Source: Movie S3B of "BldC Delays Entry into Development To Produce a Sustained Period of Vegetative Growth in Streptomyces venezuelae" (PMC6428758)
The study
The authors delete bldC, which encodes a small DNA-binding protein, in the filamentous bacterium Streptomyces venezuelae, and examine growth, development and gene expression. This species can complete its spore-to-spore life cycle in liquid culture.

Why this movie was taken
It is the complementation control, to be compared with matching movies of the wild type and the bldC mutant. The strain is the bldC mutant carrying one copy of bldC under its native promoter, integrated elsewhere in the chromosome. It grows in liquid MYM medium in a microfluidic system. Yellow is FtsZ-YPet, expressed from the native ftsZ promoter; it reports the cell division protein FtsZ. Single scattered Z-rings mark vegetative cross-walls; ladders of regularly spaced rings mark sporulation septa. Single panel, YFP channel only (100 ms exposure); the DIC channel is a separate movie. One image every 30 min; printed clock 03:00 to 21:00 (h:min; the caption counts from the first image, the matching figure from inoculation). No scale bar.

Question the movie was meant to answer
Where and when does FtsZ signal appear in the hyphae of the complemented strain, and in what pattern?

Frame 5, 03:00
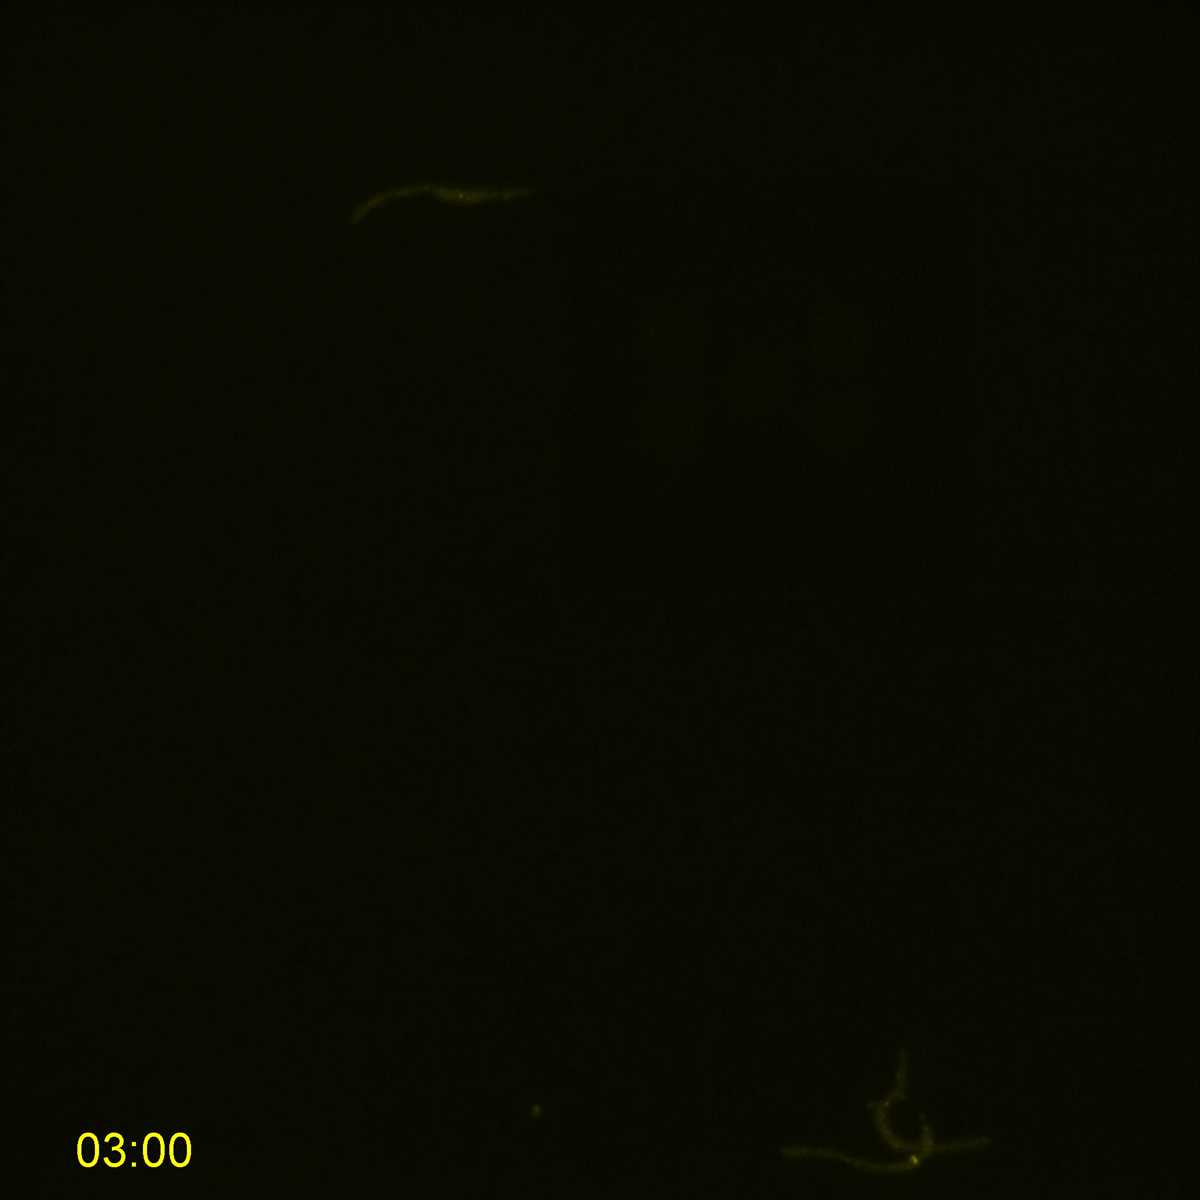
Streptomyces venezuelae grows as a filament: a spore germinates, its germ tubes extend at the tips and branch, and occasional cross-walls divide the hyphae into long compartments that still hold many chromosomes. FtsZ, a tubulin-like GTPase, polymerises into the ring that guides each septum. In other work on this genus, developmental regulators raise ftsZ expression at sporulation, and ladders of Z-rings then cut hyphae into chains of spores. BldC helps control entry into that programme. Here the bldC mutant carries a restored copy, so the test is whether FtsZ shows the normal timing and pattern: sparse rings during growth, ladders only later.

At 03:00 the cells are young vegetative filaments with little FtsZ-YPet. One short, unbranched hypha and a small branched germling, possibly two overlapping, carry faint, mostly diffuse signal, which suggests largely unassembled FtsZ. A brighter spot near the germling's base could be an early cross-wall ring, although hyphae crossing there could add to the signal. An isolated dot is probably an ungerminated spore. No ladder is present, so sporulation septation has not begun. The five small squares belong to the chip and are not cells.

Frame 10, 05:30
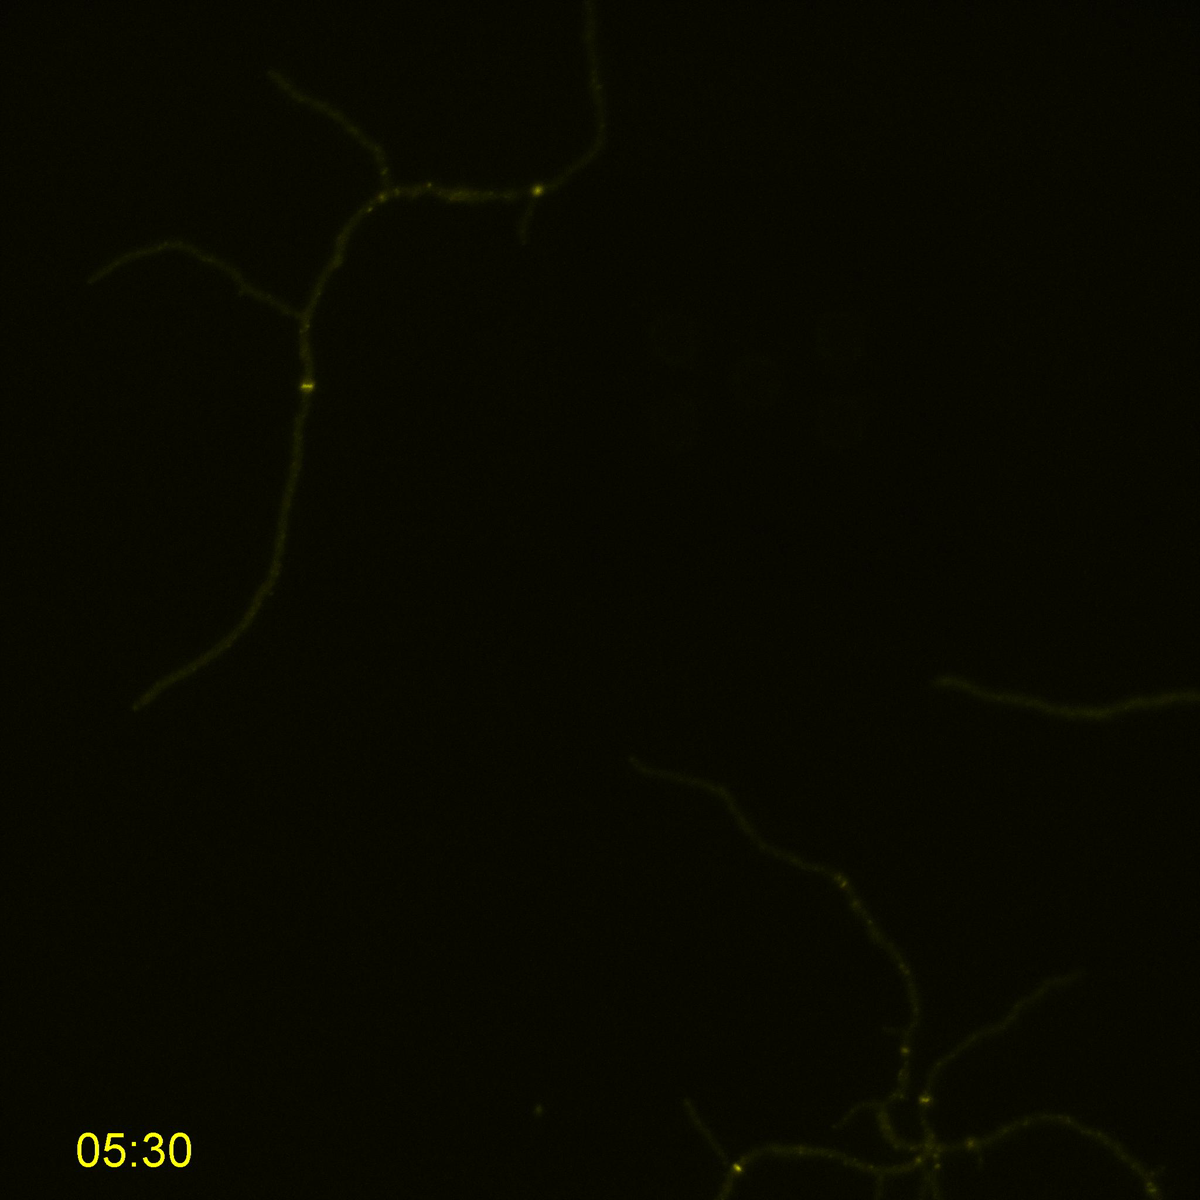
The complemented strain is in vegetative growth, building a branching mycelium and placing only isolated cross-walls. The upper hypha lengthens severalfold from both ends while its branch points stay put, as expected when new wall is added at tips. Two side branches emerge by 04:30 and a third by 05:30, so new growth sites are being set up in older wall, probably through DivIVA-based complexes as in other streptomycetes. Another hypha grows in from outside the field.

FtsZ-YPet stays low and diffuse, but single bright foci form well behind the tips, probably Z-rings; the one below the lower branch looks like a transverse band. They come at different times: one at the bend brightens by 03:30 and fades by 05:00, another appears at 05:00, and the band at 05:30. The fading fits a ring disassembling after closure, though the septum itself is not visible. Two foci precede branches beside them, too few to show a link. No ladders form, so sporulation septation has not started.

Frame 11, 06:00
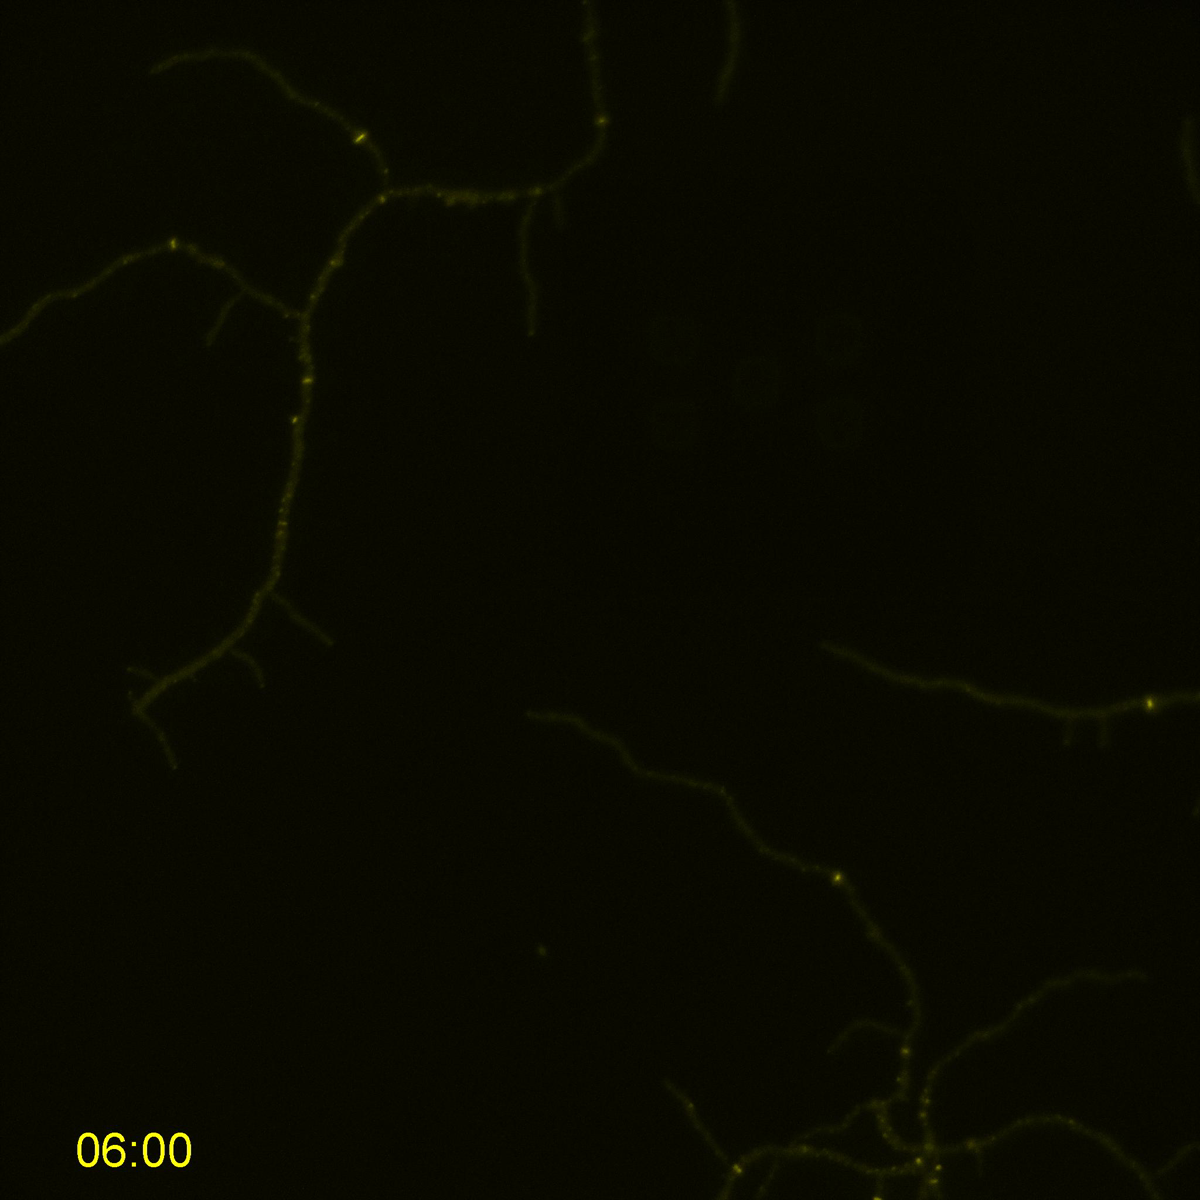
The mycelium speeds up its branching while cross-wall sites turn over. Most leading tips keep extending, but the lower end of the upper hypha stays where it was, and at least four thin branches appear at or just behind it. The tip stalled in open space, with no chip post in its way in the matching DIC movie, so growth has probably passed from a stalled apex to new sites for an internal reason; in other streptomycetes, breakup of the tip polarity complex can trigger such branching, although no polarity protein is labelled here. A small bump on the left branch has grown into a side branch, and the hypha entering from the side now carries two short buds.

FtsZ-YPet assembles as single rings along several hyphae: sharp transverse bands appear on the two older side branches, well behind their tips. The band below the lower branch and the focus beside the third branch, first seen at 05:00, both dim within 30 minutes, as expected if rings disassemble during or after septation, though focus drift could contribute. A weaker spot appears near the dimming band, but isolated pairs are not a ladder. Division remains vegetative.

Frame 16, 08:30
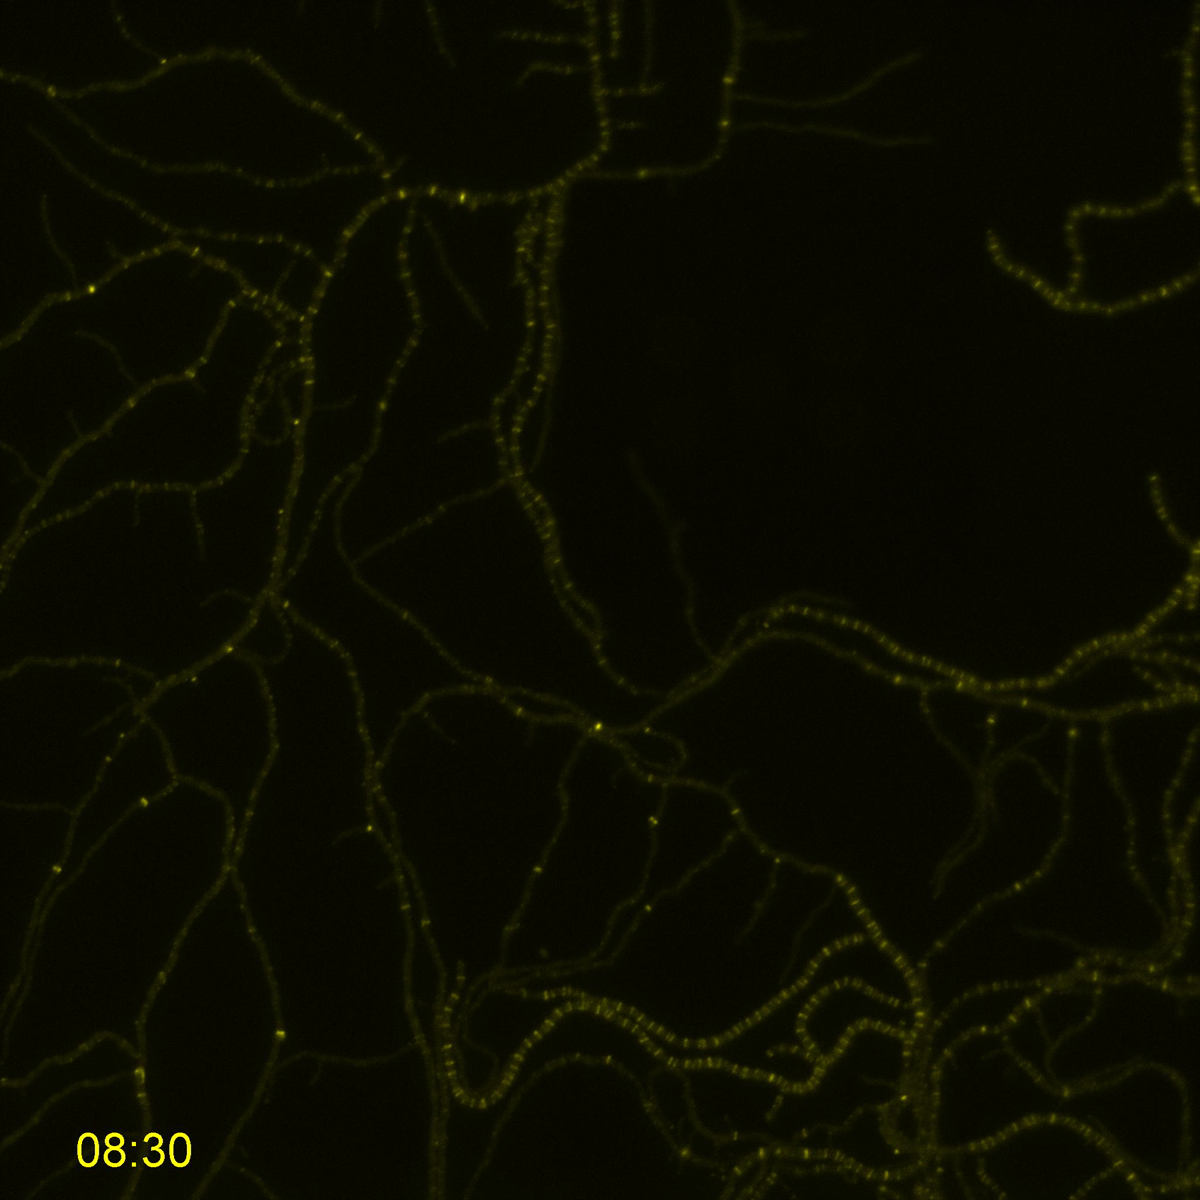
The complemented strain passes from vegetative growth into sporulation septation, but only in some hyphae. Until 07:30 the mycelium mainly expands: tips lengthen, new branches emerge from older wall, and FtsZ-YPet still forms mostly isolated rings. By 08:00 faint ladders line several hyphae, and by 08:30 long runs of closely and regularly spaced rings fill the branches of the lower mycelium, the paired branches below the upper hypha and filaments near the side. Many of these are young branches that were short or absent at 06:00.

FtsZ-YPet brightens throughout these stretches as rings assemble, which suggests more FtsZ is being made, probably through developmental activation of ftsZ, rather than existing protein merely condensing. In other work, partners such as SepF and SsgB help position and stabilise such ladders.

Neighbouring thin branches still extend with few foci, and much of the other mycelium keeps scattered or irregular ones, so commitment appears local. Septum closure and spores are not visible yet.

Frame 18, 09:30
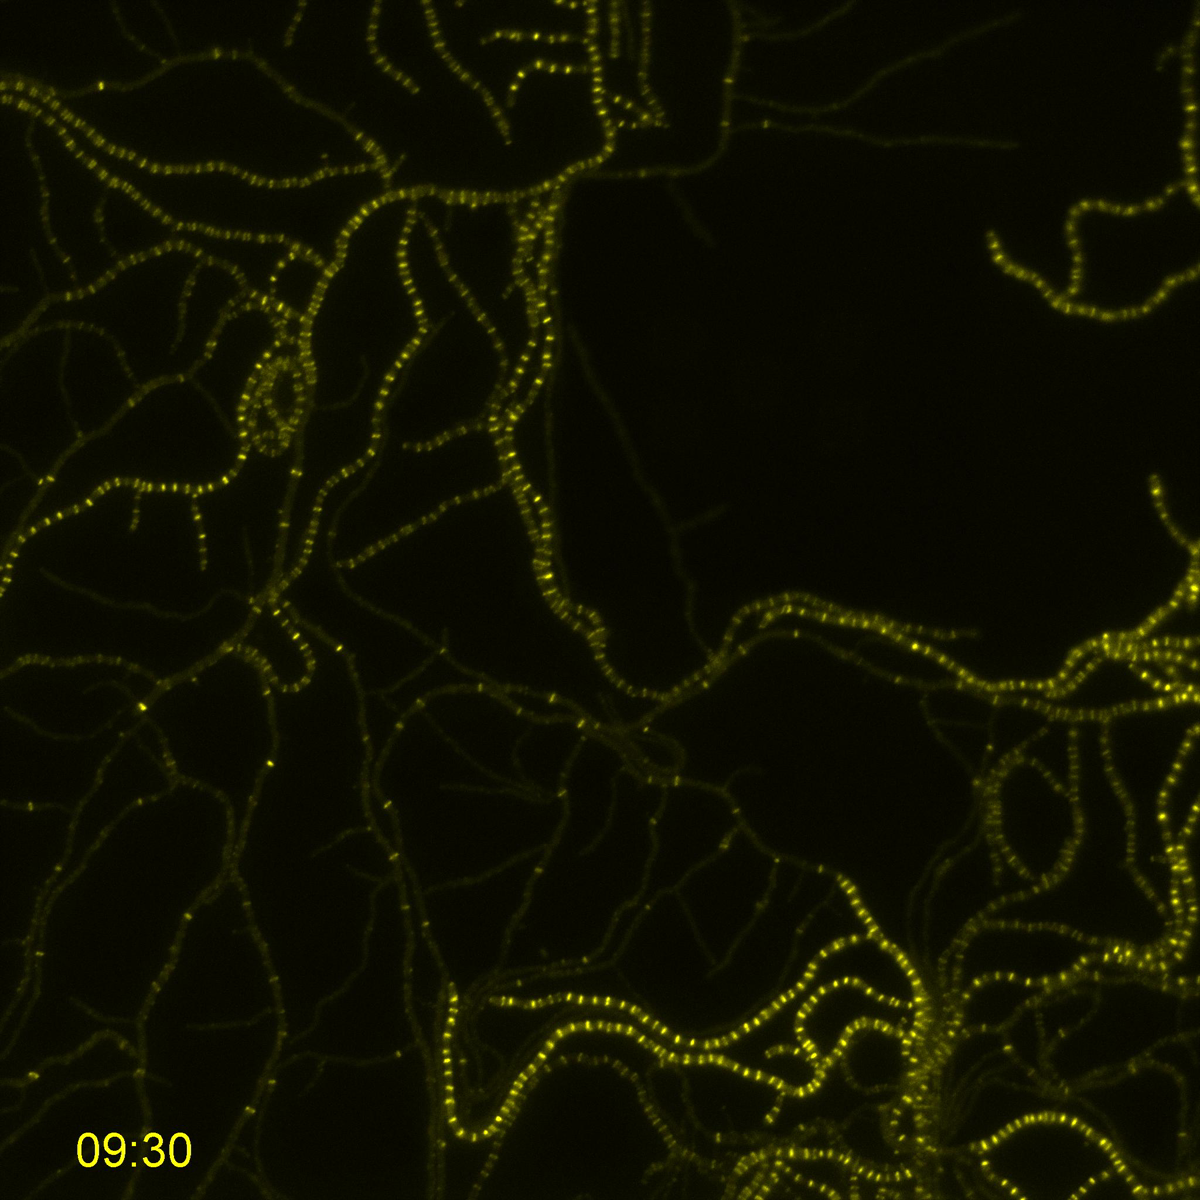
Sporulation septation spreads through much of the mycelium, apparently compartment by compartment. FtsZ-YPet in the lower branches that formed ladders first is now in brighter, sharper, evenly spaced rings, so assembly is still under way. New ladders fill the looped branch, several short side branches and part of the upper hypha's older trunk, so commitment is not limited to young wall.

Ladders end abruptly along some filaments: the lower branch has one up to a definite point and scattered foci beyond it. Vegetative cross-walls probably set these borders, isolating compartments with different levels of developmental regulators, but walls are not visible here.

Growth and septation look largely exclusive. Laddered tips at the side and on two short branches barely move, while thin ladder-free branches keep extending. One young branch lengthens and acquires a ladder within the hour, consistent with growth stopping before division. Some ladder-free stretches lose irregular foci and dim, so FtsZ may be falling there, though focus differences could contribute. No rings have cleared from the ladders, so completed septation is not yet evident.

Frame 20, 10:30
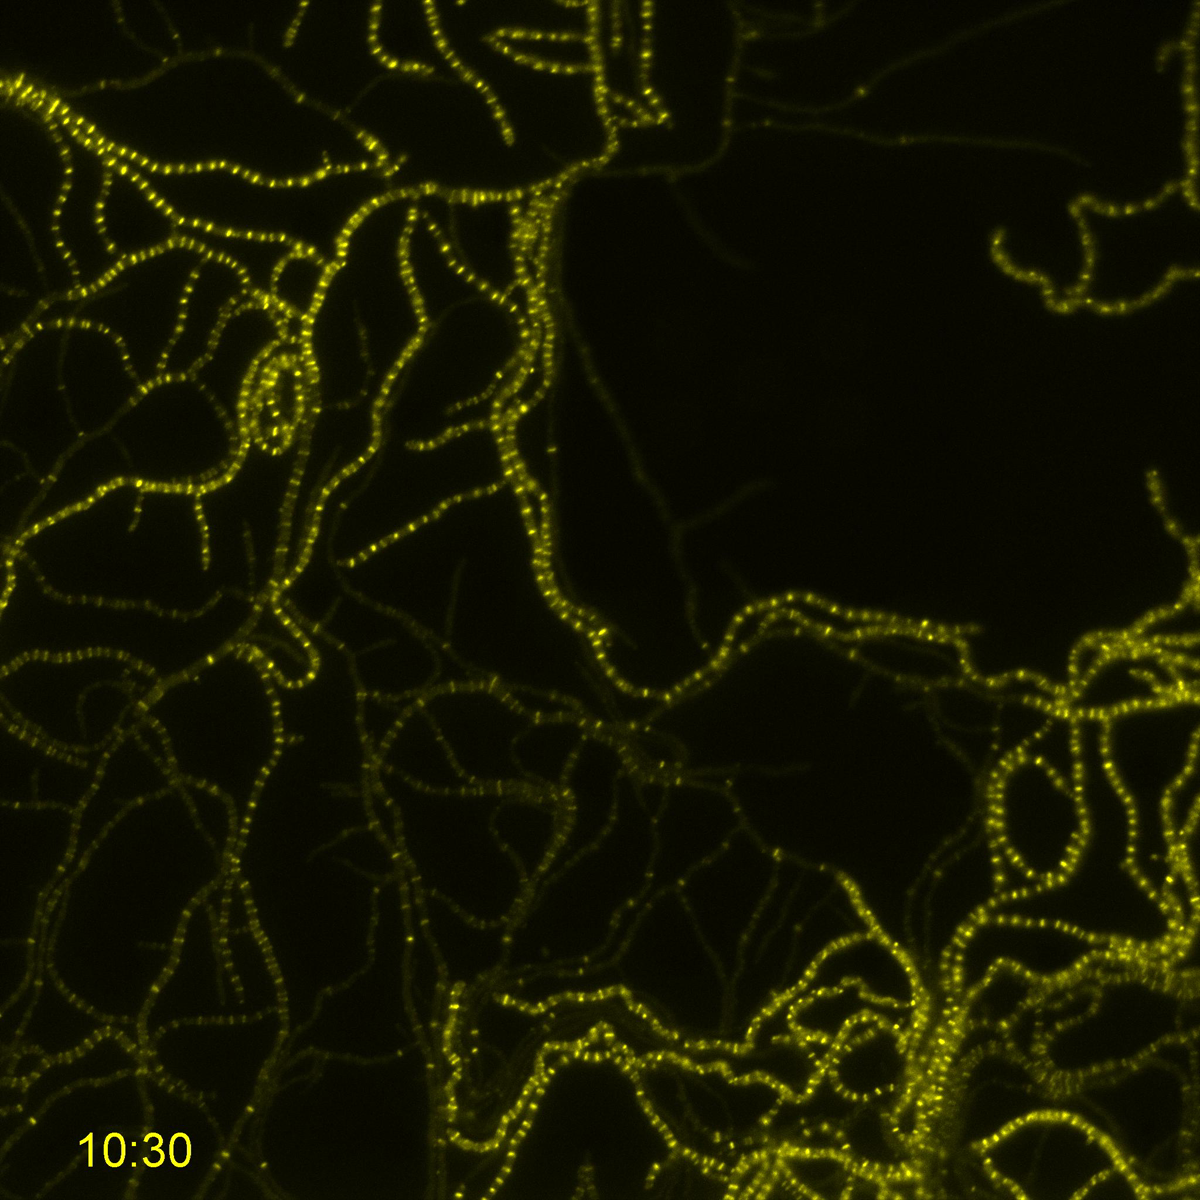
Sporulation septation now reaches hyphae that lagged, while the earliest ladders finish some of their septa. FtsZ-YPet assembles into ladders in the mycelium below and beside the loop, through branches that held scattered foci at 09:30. The loss of irregular foci I read as possibly falling FtsZ was, at least in these hyphae, probably a prelude to ladder assembly. Ladders now continue past several former borders, which fits compartments committing at different times.

In the lower branches that laddered first, sharp transverse bands become dot-like or blurred by 10:30, and smooth curves turn wavy. In the matching DIC movie these hyphae were smooth at 09:30 and are now short rods joined end to end and angled at the joints, so some septa have closed about two hours after the ladders became bright. Wild-type Z-rings last about as long in other work (PMC8748795). Many dots lie inside the rods and not at the open joints, so FtsZ has probably already left the septa that opened, and the dots mark septa still unfinished. Sister spores of this species separate by fast, hinged snapping (PMC4999543), which would give these angles.

Thin, ladder-free branches bordering the empty area keep extending, so vegetative growth persists beside sporulation. Rings have not cleared from whole chains.

